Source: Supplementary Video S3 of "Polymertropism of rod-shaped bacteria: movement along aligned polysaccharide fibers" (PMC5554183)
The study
The authors ask how the physical state of a polysaccharide gel affects surface movement of the rod-shaped, biofilm-forming bacterium Myxococcus xanthus. Agar is compressed by inserting a short piece of plastic tubing between the dish wall and the agar slab. Water squeezed out is left to evaporate, then 4 µl drops of dense cell suspension are spotted on the surface.

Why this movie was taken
It is part of the basic description of colony-edge behaviour, with companion movies of uncompressed agar and of another edge of a colony on compressed agar. Here the agar is compressed from top to bottom of the frame, and one side edge of a colony is filmed. The paper calls groups of cells at the colony edge "flares". Single panel, greyscale transmitted light, inverted microscope, no fluorescent marker. Strain (presumably wild type) and agar concentration are not stated for this movie. Time lapse of 12 h, the first 12 h of growth, nominally one image per minute; about half of the file's frames are duplicates, so the exact frame interval is unsure. No printed clock. Field 3.7 mm wide.

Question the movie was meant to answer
How does the colony edge change on compressed agar, and how do any flares behave over time (direction, persistence)?

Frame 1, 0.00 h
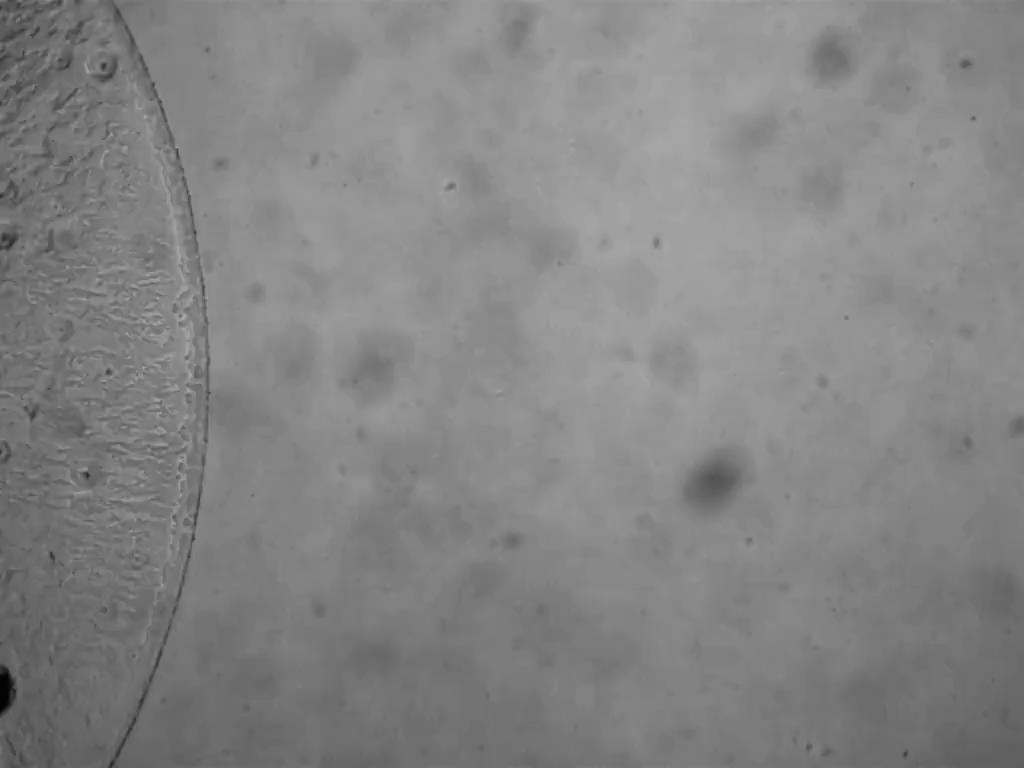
The system is a dense colony of *Myxococcus xanthus* rods just settled on squeezed agar. In other work, these cells glide without flagella using two engines. In S-motility, type IV pili at the leading pole extend, stick to neighbours or exopolysaccharide, and retract, moving cells in groups. In A-motility, adhesion complexes grip the substrate and drive even lone cells along slime trails. Periodic polarity reversals, set by the Frz pathway, determine how far a cell persists in one direction. Stressed agar is known to bias this movement at right angles to the compression (elasticotaxis), probably because cells follow aligned polymer. Outward from this edge is that direction, so the movie asks whether flares form here, and whether they hold their heading.

For now the colony keeps the shape of its drop: its margin is a smooth arc with a thin dark rim, and no flares reach the bare agar. Inside, the cell layer is already uneven, with fine ridges running roughly toward the edge in the middle of the arc. These may be early cell alignment, or only texture left as the drop dried; one frame cannot separate them. Single cells, several micrometres long, are not resolved at this scale, so isolated scouts could go unseen.

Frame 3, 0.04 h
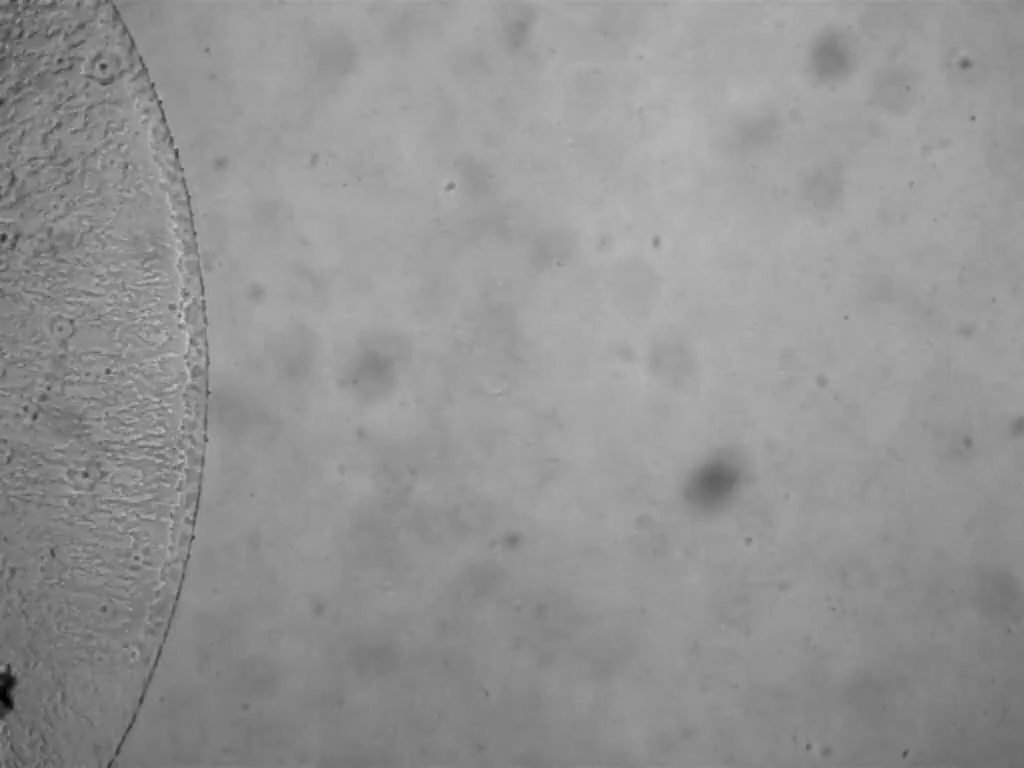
The colony has not begun to expand. Its margin holds the same arc, and the agar beyond it is unchanged apart from overall brightness. This is expected: in other work *M. xanthus* glides at only a few micrometres per minute, so cells could cover perhaps 10 µm in this interval, too little to show clearly at this scale.

Inside, the cell layer has changed more. Its coarse relief has become finer and flatter, while the outward-running ridges in the middle of the arc persist. Because this happened across the whole layer within minutes, the likelier cause is residual liquid draining into the agar or evaporating and letting cells settle, rather than cells crawling into new groups. That favours drying as the source of much of the early texture, though local cell rearrangement could contribute. Small dark points stand out more along the rim; they could be cell clumps, but none projects as a flare.

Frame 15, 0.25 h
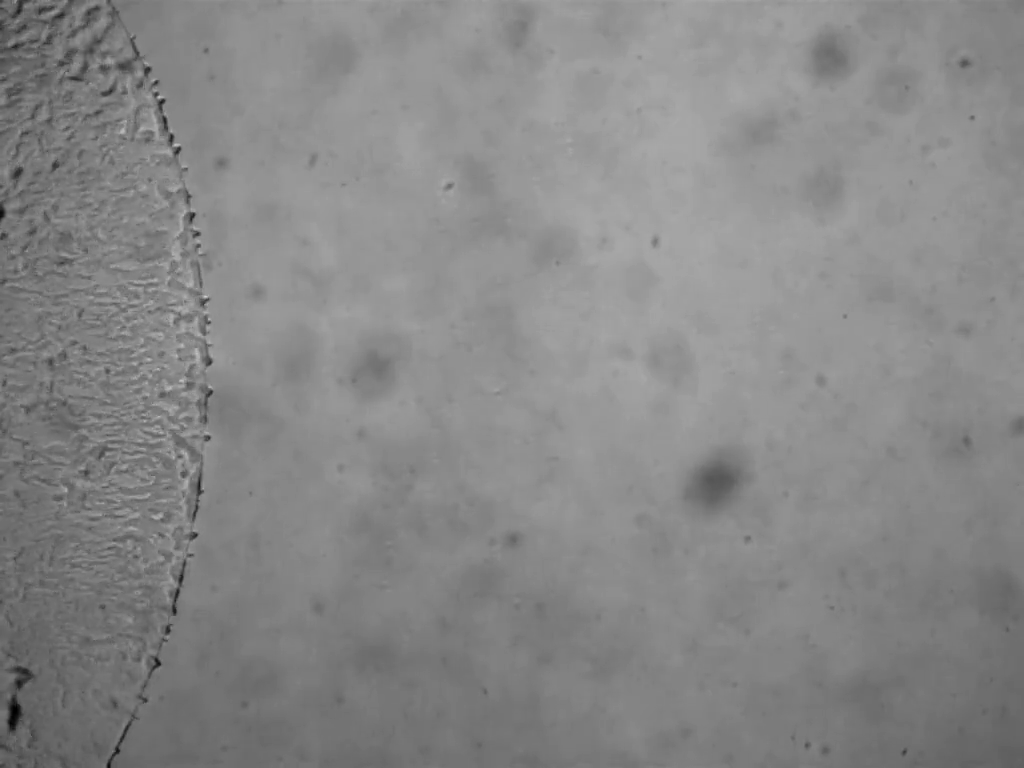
The colony edge is starting to break into small cell groups, probably the first flares. Points on the rim that were only dark specks have grown steadily into stubby outward bumps, roughly 20-30 µm tall, while the margin between them has barely advanced. That is about 2 µm per minute, within the gliding speeds known for *M. xanthus*, so movement by cells is plausible, though residual liquid could still be reshaping the rim.

Just behind the margin, the smooth band has broken up as ridges reach the edge and dark patches gather beneath some bumps. Cells may be feeding these sites along the ridges, with pili and shared exopolysaccharide holding them together. This gradual, local remodelling makes drying alone a weaker explanation for the texture than I suggested earlier.

The bumps are too short to reveal a compression-guided heading: here, simply leaving the colony and moving at right angles to the stress are nearly the same direction.

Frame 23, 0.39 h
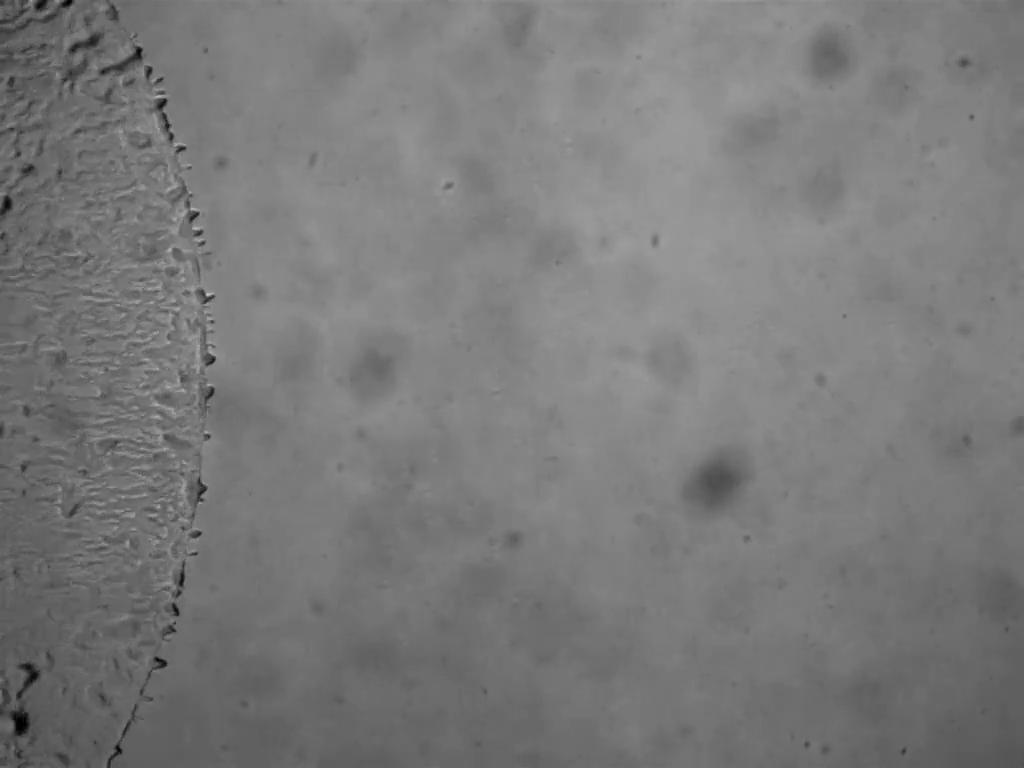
The cells are now pushing past the old drop boundary as discrete groups, so these are young flares. Existing bumps have persisted in place and lengthened to roughly 30-40 µm, and thin spikes only a few cells wide have appeared or sharpened between them. The margin between flares has hardly moved. Growth of about 1-2 µm per minute, sustained at fixed sites, fits gliding better than spreading liquid, which would tend to push the whole rim outward.

Probably, cells at each tip are held together by pili and exopolysaccharide, while followers use the slime trail already laid. Behind the margin, fine ridges are merging into fewer, broader ones and dark patches are becoming more distinct, consistent with cells collecting into larger groups, although continued drying could contribute.

On the lower flank, where the margin slopes, several spikes point nearly at right angles to the compression rather than straight out from the rim. This hints at elasticotaxis, but they are still too short to be sure.

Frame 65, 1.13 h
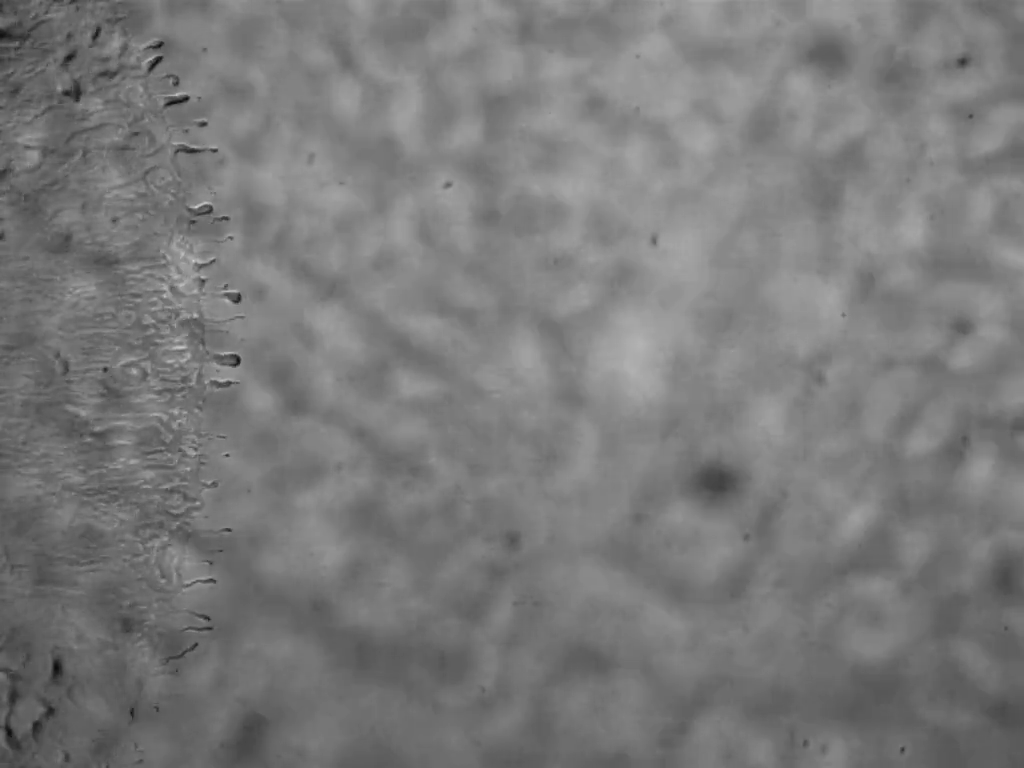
The flares have grown from stubs into travelling cell groups. The longest now reach roughly 100-150 µm past the old drop boundary, and their tips advanced steadily at about 2 µm per minute. Several carry a thick, rounded head on a thinner stalk, so cells are probably piling up behind the leaders, held by pili and exopolysaccharide, while fewer occupy the trail behind. Others stay thin, and a few near the upper flank hook at the tip, so heading is not yet rigid.

Direction is now more telling. On the lower flank, where the margin slopes, most flares run nearly at right angles to the compression instead of straight out from the rim, strengthening the case for elasticotaxis. The uppermost flares still tilt outward, so the alignment is incomplete.

Behind the flares, cells have remodelled the edge into a network of curved ridges and small loops, and the old rim is breaking up. The new mottling over bare agar is probably condensation, not cells, and it obscures the interior.

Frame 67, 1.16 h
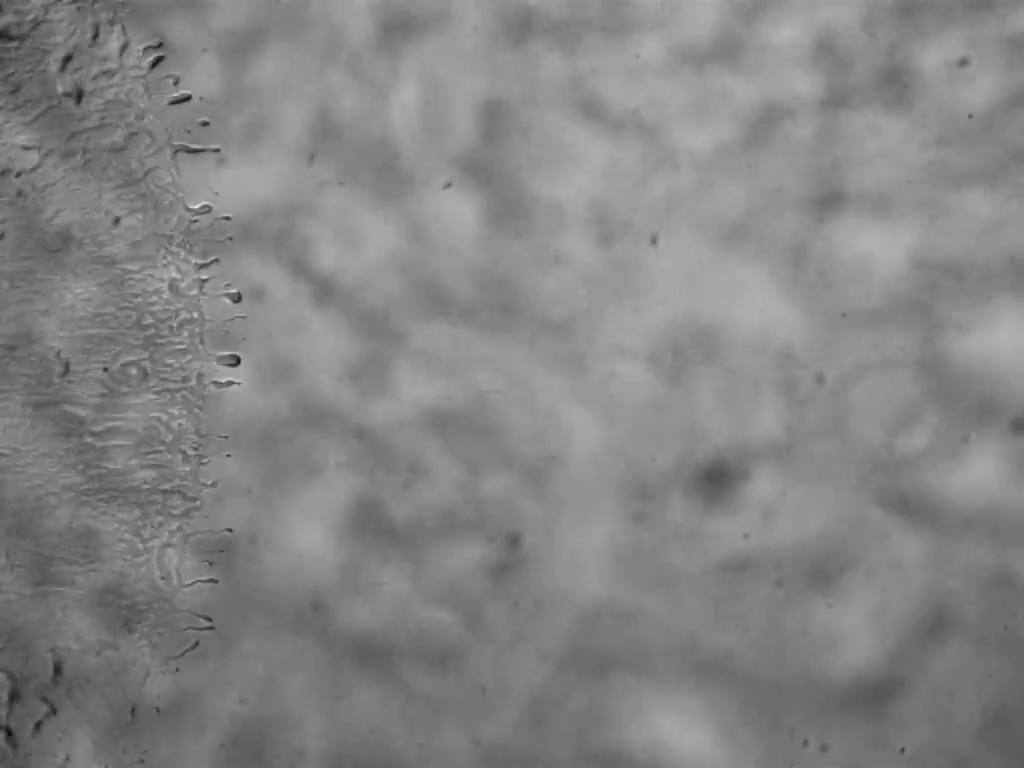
The flares keep their places and headings over these roughly two minutes, with little measurable advance. A few thin ones, such as the long straight flare near the upper flank and one on the lower flank, may have gained 5-10 µm. That fits the earlier pace of about 2 µm per minute but is close to the limit of what can be resolved here. The thick-headed flares keep their rounded heads, so these cell groups are holding together over this interval, probably through pili and exopolysaccharide. Reversals by individual cells within them would not be visible.

The large change is over the bare agar, where patches hundreds of micrometres wide have rearranged. Gliding cells could not cover that distance in this time, which strengthens the reading of condensation rather than cells. The same shifting background makes the apparent sharpening of loops and ridges inside the colony unreliable as evidence of new cell rearrangement.

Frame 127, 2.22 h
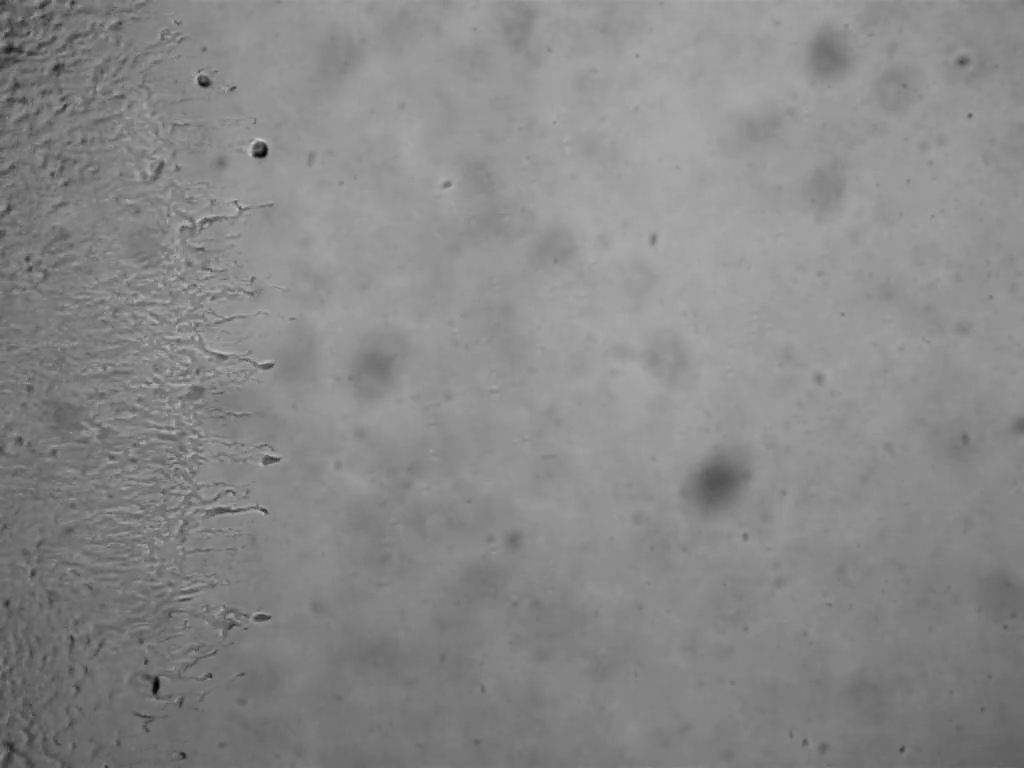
The flares keep advancing mostly at right angles to the compression, typically at about 3 µm per minute, but the groups are being remade and some already turn back. The two thick-headed mid-edge flares broke up or merged into branching strands within about twenty minutes, so the cohesion I described was temporary. A hooked flare beside them curled into a ball, then backed up about 100 µm at roughly 4 µm per minute and rejoined the edge by about 2.0 h. Backing at gliding speed suggests that many cells changed direction together, perhaps by polarity reversal, though recoil of its strand could contribute.

Near the upper flank, the long straight flare advanced at nearly 4 µm per minute, drew its cells into a teardrop and then a round mass almost cut off from the colony, and slowed to about 1 µm per minute. Above it, a smaller group rounded and backed up about 60 µm. A lower group also rounded and slowed, then became pointed and sped up. Probably, cells at mixed headings inside a ball cancel each other's pull, while aligned cells restore it; liquid surface tension could also cause the rounding.

Behind them, loops have given way to fine outward ridges and a fringe of thin strands, suggesting wider alignment. The haze has cleared, supporting condensation.

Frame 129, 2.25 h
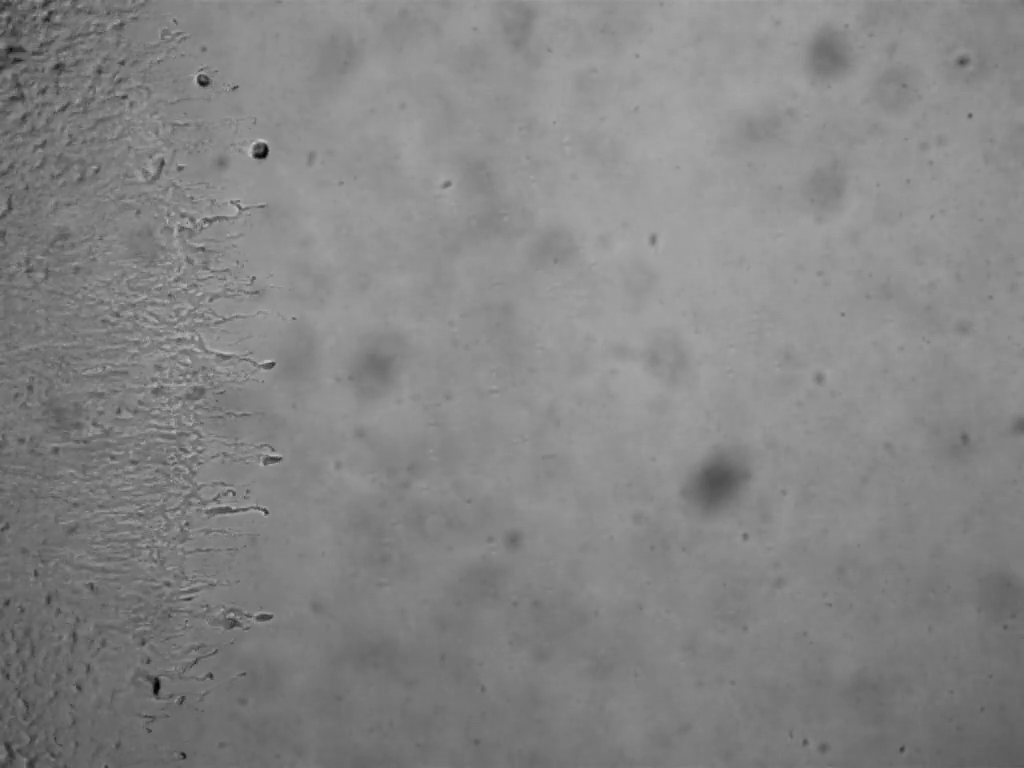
The flares mostly hold their shape and heading over these roughly two minutes. The teardrop group on the lower flank and the two pointed groups at mid-edge each gained about 7-9 µm at right angles to the compression, a little faster than their earlier pace of about 3 µm per minute, though so short a step is near the limit of what can be measured. The round mass near the upper flank moved only about 2 µm, in keeping with the slowing that came with its rounding. That the heads stay compact while the strands behind them stay thin suggests that cohesion, probably through pili and exopolysaccharide, outlasts individual cell movements that are not resolved here.

Inside the colony, the relief looks altered over a wide area, with more separate dark specks on the lower flank. Such a broad, rapid change could come from focus or moisture as easily as from cells regrouping, so the outward ridges that persist are the firmer sign of alignment.

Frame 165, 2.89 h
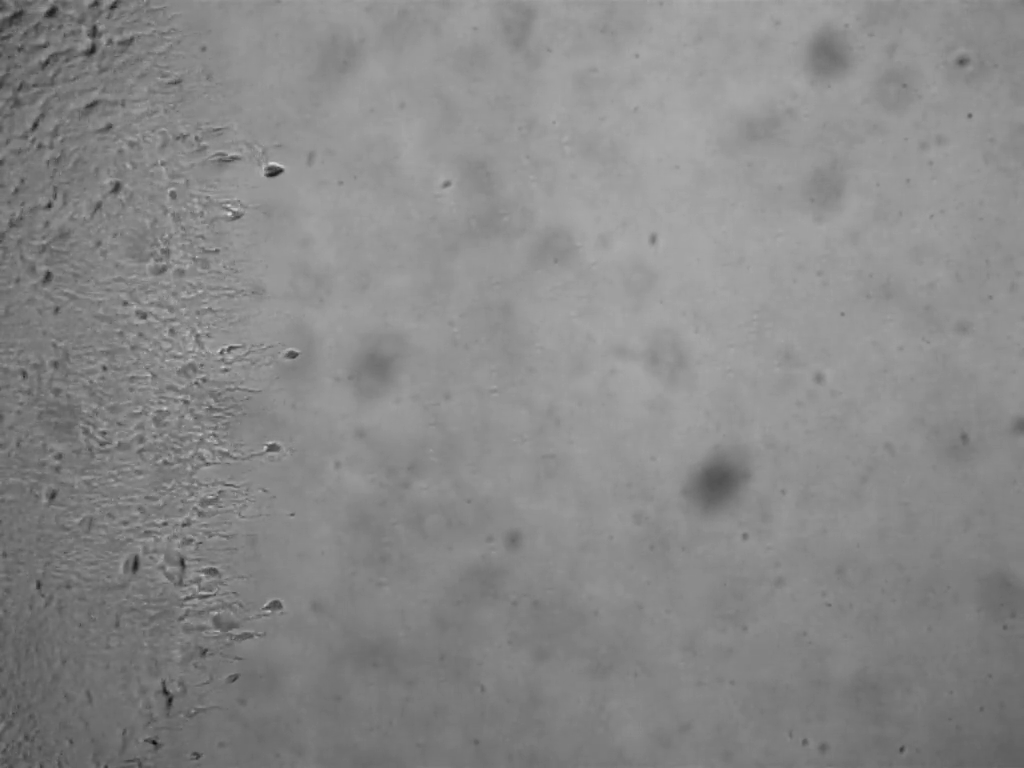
Reversal is spreading among the flares, so neighbouring groups now move in opposite directions along the same axis. The upper mid-edge flare gained about 90 µm, roughly 2.3 µm per minute, at the end of a thinning strand. Its neighbour toward the lower flank gained about 45 µm, rounded and paused near 2.6 h, then backed up almost to where it began. The lower-flank teardrop did the same on a smaller scale: it advanced about 60 µm, rounded, stopped by about 2.7 h and has slipped back about 15 µm. Each turn came just after rounding. Backing at gliding speed suggests that many cells changed direction together, perhaps through polarity reversals with contact keeping them in step, though elastic recoil of the strand could contribute.

The round mass near the upper flank drifted sideways, along the compression axis, then became pointed outward and sped up to about 2.5 µm per minute. That supports my guess that aligned cells restore net pull, and it shows heading can be lost and regained. A smaller ball above it moved back into the edge, and a speck of cells that had led the whole mid-edge vanished by about 2.4 h. Thus compression probably biases the axis of travel more than its sign.

Behind them, cells are gathering into more compact clumps among the outward ridges.

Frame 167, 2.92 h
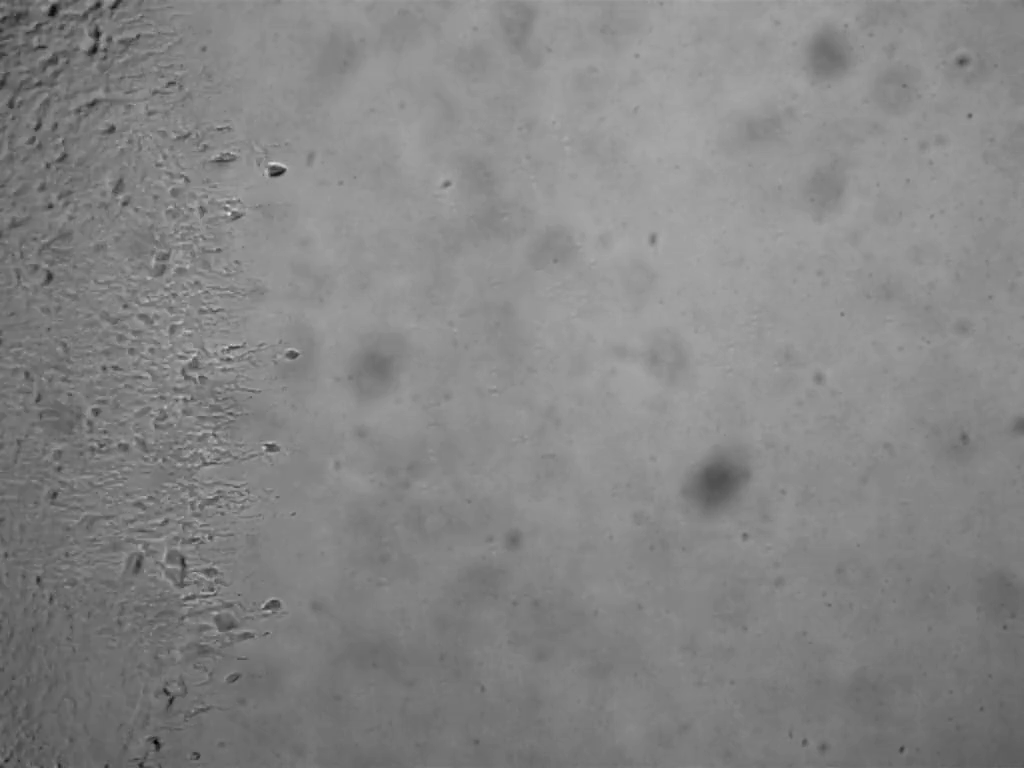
Two of the flares are still backing toward the colony while a third moves outward, so neighbours continue to disagree in direction though they share an axis. The pointed group near the upper flank gained about 10 µm at right angles to the compression, continuing its recovered outward run. The upper mid-edge group did not move detectably. Its neighbour slipped back about 4 µm, and the lower-flank teardrop about 7 µm. Each step is small, but both fit retreats already under way for some minutes at roughly 2 µm per minute, so these are probably sustained reversals rather than stalls. Groups this close together doing different things suggest that each sets its own timing, probably through the reversals and alignment of its own cells, rather than answering one signal along the edge, although two of them turned within minutes of each other.

Inside the colony, the outward ridges persist, but many clumps look different over a wide area. Focus or moisture could change their contrast this quickly, so the gathering into compact clumps I described is less certain than the alignment.

